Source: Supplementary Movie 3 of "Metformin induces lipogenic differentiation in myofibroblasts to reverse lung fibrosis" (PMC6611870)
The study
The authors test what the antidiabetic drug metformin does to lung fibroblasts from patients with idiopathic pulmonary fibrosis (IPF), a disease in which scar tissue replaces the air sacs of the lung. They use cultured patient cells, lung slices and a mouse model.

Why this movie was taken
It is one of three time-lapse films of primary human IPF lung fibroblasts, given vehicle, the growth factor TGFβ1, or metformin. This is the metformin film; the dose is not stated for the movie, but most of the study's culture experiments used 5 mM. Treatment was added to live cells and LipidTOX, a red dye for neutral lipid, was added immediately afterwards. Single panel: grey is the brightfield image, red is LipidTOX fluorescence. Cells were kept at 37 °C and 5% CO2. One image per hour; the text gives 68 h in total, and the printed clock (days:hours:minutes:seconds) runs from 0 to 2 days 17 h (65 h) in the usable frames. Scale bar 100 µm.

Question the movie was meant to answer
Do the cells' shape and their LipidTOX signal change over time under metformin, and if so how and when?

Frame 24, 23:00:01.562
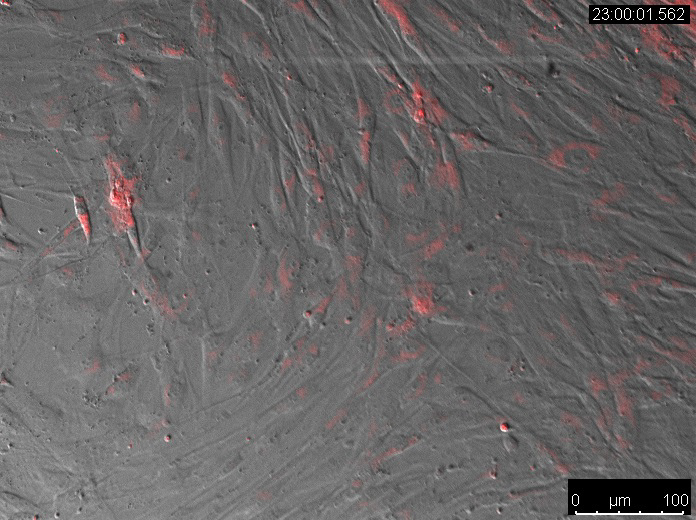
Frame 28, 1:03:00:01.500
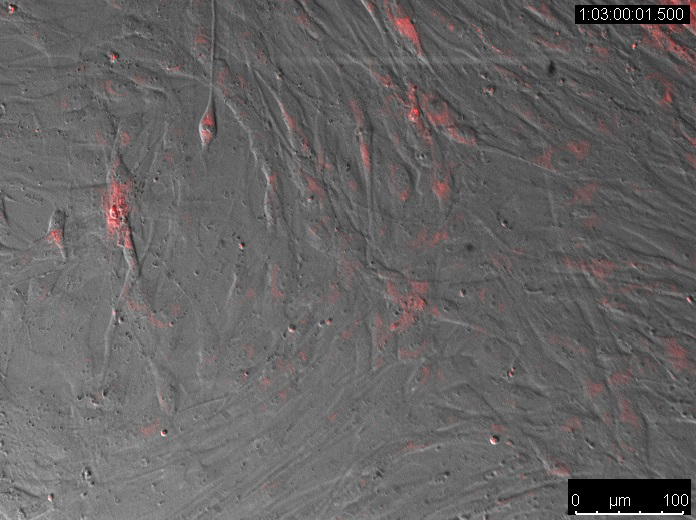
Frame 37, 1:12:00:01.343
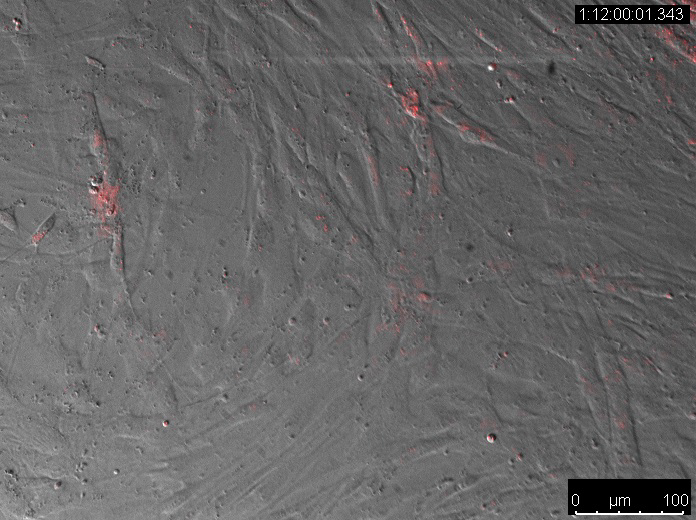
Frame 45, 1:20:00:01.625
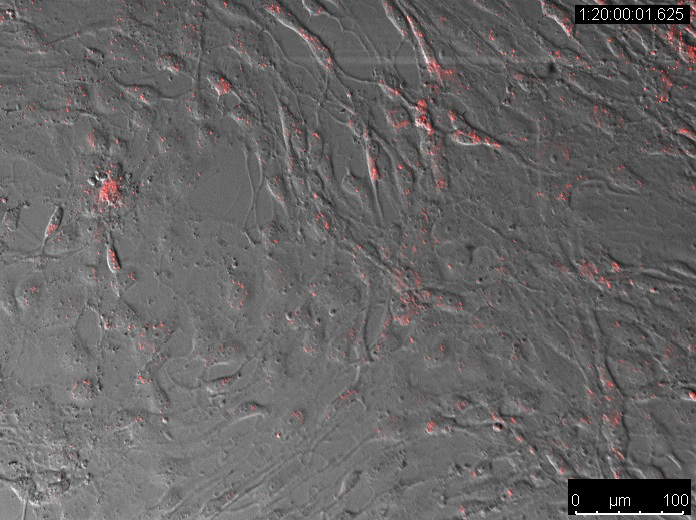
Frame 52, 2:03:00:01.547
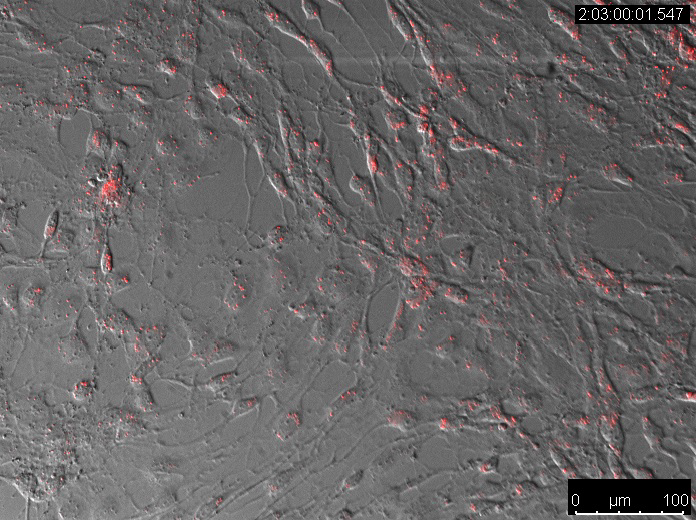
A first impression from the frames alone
Crawling stops about ten hours before the cells retract and lipid puncta appear. Seen: from about 30 h cells are still spread but neighbours barely change from hour to hour. Margins withdraw and LipidTOX puncta appear only from about 39-40 h. Established: lamellar protrusion needs Rac-driven actin turnover and ATP, and metformin limits respiration. Inference: motility arrest is the earliest shared response in the film. It may mark an energy or Rac threshold upstream of both later changes, or be independent of them. The background question asks only about shape and lipid, so this intermediate state (spread, immobile, lipid-poor) would be missed by endpoint images.

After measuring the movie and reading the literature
Metformin-treated scar cells slow before they shrink
In one metformin film, lung fibroblasts that had been slowing gradually become almost motionless at about 35-37 hours while still spread out, and only then, 1-3 hours later, start to pull in their edges as bright lipid dots multiply; in the single untreated and TGFβ1 films most areas keep moving.

Fibroblasts in this metformin film nearly stop crawling before they shrink, but the first reader's clock is too early and the gap too long. It is one film of one field, and I measured image patches, not tracked cells.

Until 18 h the treated cells move as fast as vehicle cells. Movement then declines: 3.8 µm per hour at 14 h, 2.2 at 28 h, and more steeply from about 29 h to 0.8 at 36 h. At 30 h cells still move. At 35-37 h they are broad, flat and nearly still. Movement rises briefly at 38-40 h as edges withdraw, then almost ends. Steep slowing leads the first texture sign of retraction (36.75 h) by 7-8 h, whereas true stillness leads it by only 1-3 h. The number of bright puncta rises at 38 h, but puncta take a growing share of the red from about 34 h, before full stillness.

Applying the same test to each film, correlation between successive hours rose clearly in 111 of 132 metformin tiles, against 42 of 135 vehicle and 42 of 127 TGFβ1 tiles. So controls slow too, as crowded cultures do, but less, and they do not retract. Focus, drift and debris do not explain the arrest.

The causal part is untested. Across 123 tiles, the hour a region stopped did not predict the hour it retracted (r = -0.03), which speaks against a simple local trigger. Arrest is not the earliest change either: diffuse LipidTOX and texture fall sooner. Nothing in the film reports ATP, glucose, AMPK, Rac or viability.

My preferred cause, at about 45%, is an energy or nutrient shortfall: no medium change is described, and in cancer cells medium renewal removes metformin's late effect. Against it, the paper's 72 h images show no evident collapse, cleaved PARP1 was not raised, and WI-38 cells stayed viable and mobile after 96 h. A transcriptional programme, toxicity in this well, or an AMPK-Pdlim5-Rac block remain open.

The paper describes only droplet gain after 48 h; Figs 1, 2, 5 and Supplementary Figs 1, 2 are endpoints. Slower fibroblast migration under metformin is already known from endpoint assays, most closely PMC9320533. What remains new is the order of events, seen once. Replicate films with medium renewed at 24 h, an ATP sensor and a death dye would decide.

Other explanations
1. AMPK-Pdlim5-Rac1 block of lamellipodia (p about 0.15). For: published in other cells; slowing begins as early as 14 h. Against: expected within hours, yet metformin cells moved at 3.2-3.8 µm/h at 10-18 h, no slower than vehicle (2.7-3.0). Neither AMPK nor Rac was imaged. An AMPK agonist lowered COL1A1 without raising PLIN2 in these cells (Fig 5), so AMPK could act on part of the response.
2. Slow drug entry or a transcriptional programme lowering motility (p about 0.2). For: COL1A1 is down at 48 h while PLIN2 and PPARg are not; gradual slowing. Against: need not give near-complete stillness followed by collapse.
3. Toxicity in this one well, including dye or light (p about 0.15). For: a single film, stillness after 46 h, granular remnants by 60 h; endpoint images look healthier. Against: controls had the same dye and imaging and survived.
4. Crowding and culture ageing: both controls slow too (vehicle 3.31 to 1.52 µm/h; 42 of 135 vehicle tiles pass the same rise test). Contributes, but cannot account for 111 of 132. Rejected as the main cause (p about 0.05).
5. Low contrast, focus, drift: noise lowers correlation; vehicle at similar contrast changes 1.94 grey levels per hour against 1.43; sharpness flat to 38 h. Rejected for the arrest. For the retraction onset, the stage jump at 38-39 h overlaps, but the visible edge withdrawal persists after it.
6. Immobile debris: masking leaves the result. Rejected.

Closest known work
Nearest: PMC9320533 (opened): mouse primary fibroblasts, 2-4 mM metformin, less transwell and scratch migration by 16-30 h, lower ATP. Same: metformin slows fibroblasts and lowers ATP. Differs: endpoint assays in mouse skin-and-limb-derived cells; no time order against shape or lipid.
PMC9936158 (opened): HFL1 lung fibroblasts, 10 mM metformin reverses TGFβ1-driven scratch closure; no time course.
PMC4852933 (opened): metformin effect on MDA-MB-231 at 48-72 h vanishes with medium renewal; no motility.
PMC4317497 (opened): AMPK-Pdlim5 suppresses Rac1-Arp2/3 and lamellipodia; the source of the Rac rival.
PMC11209726 (opened): WI-38 cells viable and migrating after 96 h of 5 mM metformin; speaks against a general arrest.
PMC7173373, PMC4017650, PMC2659440 (not opened; abstracts).
Left as new: only the order in time, in one film - near-stillness while spread, then retraction and many puncta.

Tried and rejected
Raw frame differences were dominated by stage jumps. A first registration script failed and an optical-flow script returned nothing; replaced by registered correlation, tiles and patch matching. Hinge fits alone are not specific: vehicle gives 28 h, TGFβ1 33 h. The tile stillness threshold alone is not specific: 37 of 135 vehicle and 52 of 127 TGFβ1 tiles also pass. Tile linkage of arrest and retraction: none. Red intensity was not compared in absolute terms between films because the TGFβ1 film has a diffuse display background. Single-cell or nucleus tracking and spread-area segmentation were not done. Frame 67 is blank; excluded.

